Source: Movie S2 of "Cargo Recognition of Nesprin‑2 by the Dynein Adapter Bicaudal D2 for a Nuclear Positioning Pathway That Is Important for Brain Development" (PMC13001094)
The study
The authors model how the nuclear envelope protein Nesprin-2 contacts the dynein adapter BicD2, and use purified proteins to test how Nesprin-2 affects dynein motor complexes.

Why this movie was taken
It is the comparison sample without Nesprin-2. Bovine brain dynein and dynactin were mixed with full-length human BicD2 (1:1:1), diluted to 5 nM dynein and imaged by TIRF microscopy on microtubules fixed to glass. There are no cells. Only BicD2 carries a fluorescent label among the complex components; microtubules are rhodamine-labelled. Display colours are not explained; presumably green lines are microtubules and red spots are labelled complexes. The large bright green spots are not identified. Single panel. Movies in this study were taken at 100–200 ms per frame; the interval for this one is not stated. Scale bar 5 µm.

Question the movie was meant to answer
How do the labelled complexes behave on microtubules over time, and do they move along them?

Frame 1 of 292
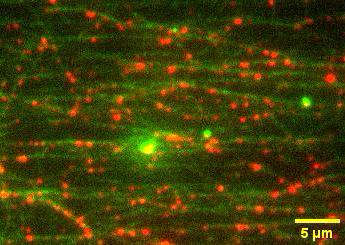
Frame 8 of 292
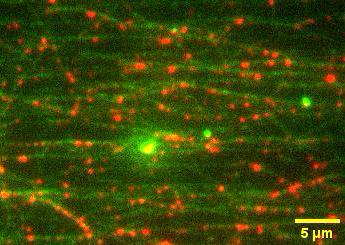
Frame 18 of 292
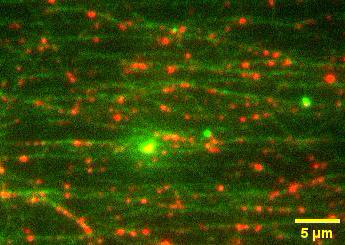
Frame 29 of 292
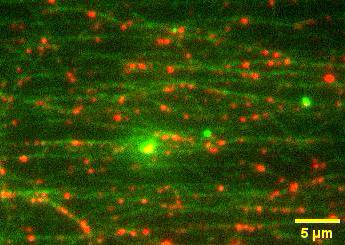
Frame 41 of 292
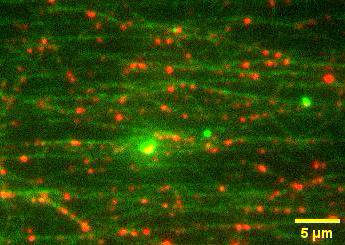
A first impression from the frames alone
A slow, one-way 'creeping' state distinct from both anchoring and running. Seen: besides still spots and fast runners, some complexes move the same way very slowly for a large part of the movie. The one above-left of the central tubulin body shifts about 1.5-2 µm rightward by about frame 150, then stays almost still to the end. The one near the bend of the curved filament creeps about 1 µm rightward. A complex that lands at lower centre near frame 142 creeps about 1 µm leftward by the end. Opposite directions and fixed tubulin bodies argue against drift. At the assumed 100-200 ms interval this is roughly 0.05-0.15 µm/s, several times slower than the fast runs. Established: activated dynein complexes commonly move several hundred nm/s. Inference: this could be weakly activated or heavily loaded dynein, several motors in one spot working against a passive tether, or very biased diffusion. A static/diffusive/processive classification would probably miss it.

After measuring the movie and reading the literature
Slow dynein creep is mostly stop-and-go movement
Some labelled spots do shift slowly one way along microtubules, but in this one movie 16 of 23 such slow directed tracks contained both near-stops and faster bursts, so they look like uneven ordinary motion and not a separate creeping state.

ATP dependence, the cause of pausing and the true speed scale cannot be tested here: there is no ATP or BicD2-alone control movie and no stated frame interval.

The slow motion is real. The above-left spot moves about 1.55 µm right by frame 146 and then nearly stops; the lower-centre spot moves about 1.4 µm left; the bend spot moves about 0.95 µm right but later jumps back and forth and is not significantly one-way over its whole track (p=0.059). Of 58 long slow tracks, 26 are significantly directional and 32 are not. Drift does not explain the directed ones: the green bodies are a weak check, because that channel may be a still overlay, but static red spots lie among moving ones.

A separate creeping state is not supported. Of 23 slow directional tracks, 16 contain both a near-stop and a burst above 15 nm per frame, and 2 contain neither. Among the 12 tracks with no suspicious jumps the numbers are 8 and 2. Artificial steady creepers show neither feature in quiet regions. In crowded regions, 1 of 10 shows both. That last control counts partly against me: crowding does create false pauses (4 of 10), and only 15 of 66 injected spots were recovered. It does not reproduce the unevenness seen: no real track had a coefficient of variation below 0.4, against 5 of 10 artificial ones. The speed distribution has no creep peak, and brightness does not predict speed. The bursts, about 120-240 nm/s at 100-200 ms per frame, are below the paper's mean run speed, so I do not claim that they are full-speed runs.

This is ordinary for the system. Velocity changes and pauses within dynein-dynactin-BICD2N runs were described in 2014 (PMC4158905), the source kymographs show uneven tracks, and the paper's 0.3 µm threshold would count these complexes as processive, so the reader's claim that a standard classification would miss them is doubtful.

A side result for the curator: 90 of 204 tracks are directional here against 7 of 134 in the other movie. The paper reports the opposite order for the assumed labels, 13% moving without Nesprin-2 and 53% with it. A file swap is my inference, at about 0.65; there is one field each, intervals may differ, my criteria are not the authors', and kymograph matching did not settle it.

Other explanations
1. Steady slow state in a minority: about 0.12. For: 2 of 23 tracks have neither stop nor burst; crowding inflates apparent unevenness. Against: 0 of 23 have CV <0.4, against 5 of 10 crowded injections; no separate peak.
2. Several motors or load: about 0.05 as the general cause. Against: speed does not follow brightness (Spearman 0.08, p=0.27). Load itself untested.
3. Diffusion: about 0.1 for the directed tracks; it is a live explanation for the 32 of 58 slow tracks that are not directional. Against for the rest: 46.5% persistent against 8.3% simulated; biased diffusion was not simulated at matched bias.
4. Tracker swaps as the source of false bursts: about 0.05. Partly tested (12 jump-free tracks, 8 still have both).
5. Drift or sliding microtubules: about 0.03. Against: static red spots and still neighbours. For: close same-line pairs correlate weakly (0.27 at <15 px, 83 pairs), which shared polarity also predicts.
Sample identity (separate question): I put a swap of the two files at about 0.65. For: the movie assumed to lack Nesprin-2 is the more motile. Against or open: file order, one field each, possibly different intervals, and kymograph matching that failed to decide.

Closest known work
Nearest: PMC4158905 (opened, passages), recombinant human dynein-dynactin-BICD2N: 20% of processive runs contain segments of different constant velocity, and runs can end in pauses. Same: mixed speeds and pauses. Differs: truncated BICD2N, labelled dynein, no claim about slow averages. Left as new here: only the count of mixed tracks in this movie, which is not a new phenomenon.
PMC6056234 (opened, passages): full-length BICD2/Egl/RNA; velocity changes within runs; processive, static and diffusive classes.
PMC8956292 (opened, passages): same assay with Nup358; DDB shows few processive events.
PMC12229497 (opened, passages): full-length BICD2, 0.44 processive events/µm/min against 1.22 with ScaC.
PMC6056235 (opened, passages): bimodal speeds (0.27 and 0.73 µm/s for dual-coloured mRNPs), both faster than the creep here.

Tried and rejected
Green bodies as sole drift fiducials; whole-field red correlation, biased by moving spots. Template matching of Fig 7A kymographs to both movies: correct, flipped and time-reversed DDBN templates scored alike (0.26 v 0.25), and the best DDB candidates did not look like the figure; a first run printed nothing. Brightness as a marker of multi-motor spots: no relation. My first wording, that the bursts are at ordinary dynein speeds, was dropped because their median peak is below the paper's mean. My first set of 46 slow tracks was not restricted to directional ones; the restricted set of 23 is used now. The slow directional count came out as 26 and, on re-run with slightly different rules, 27.

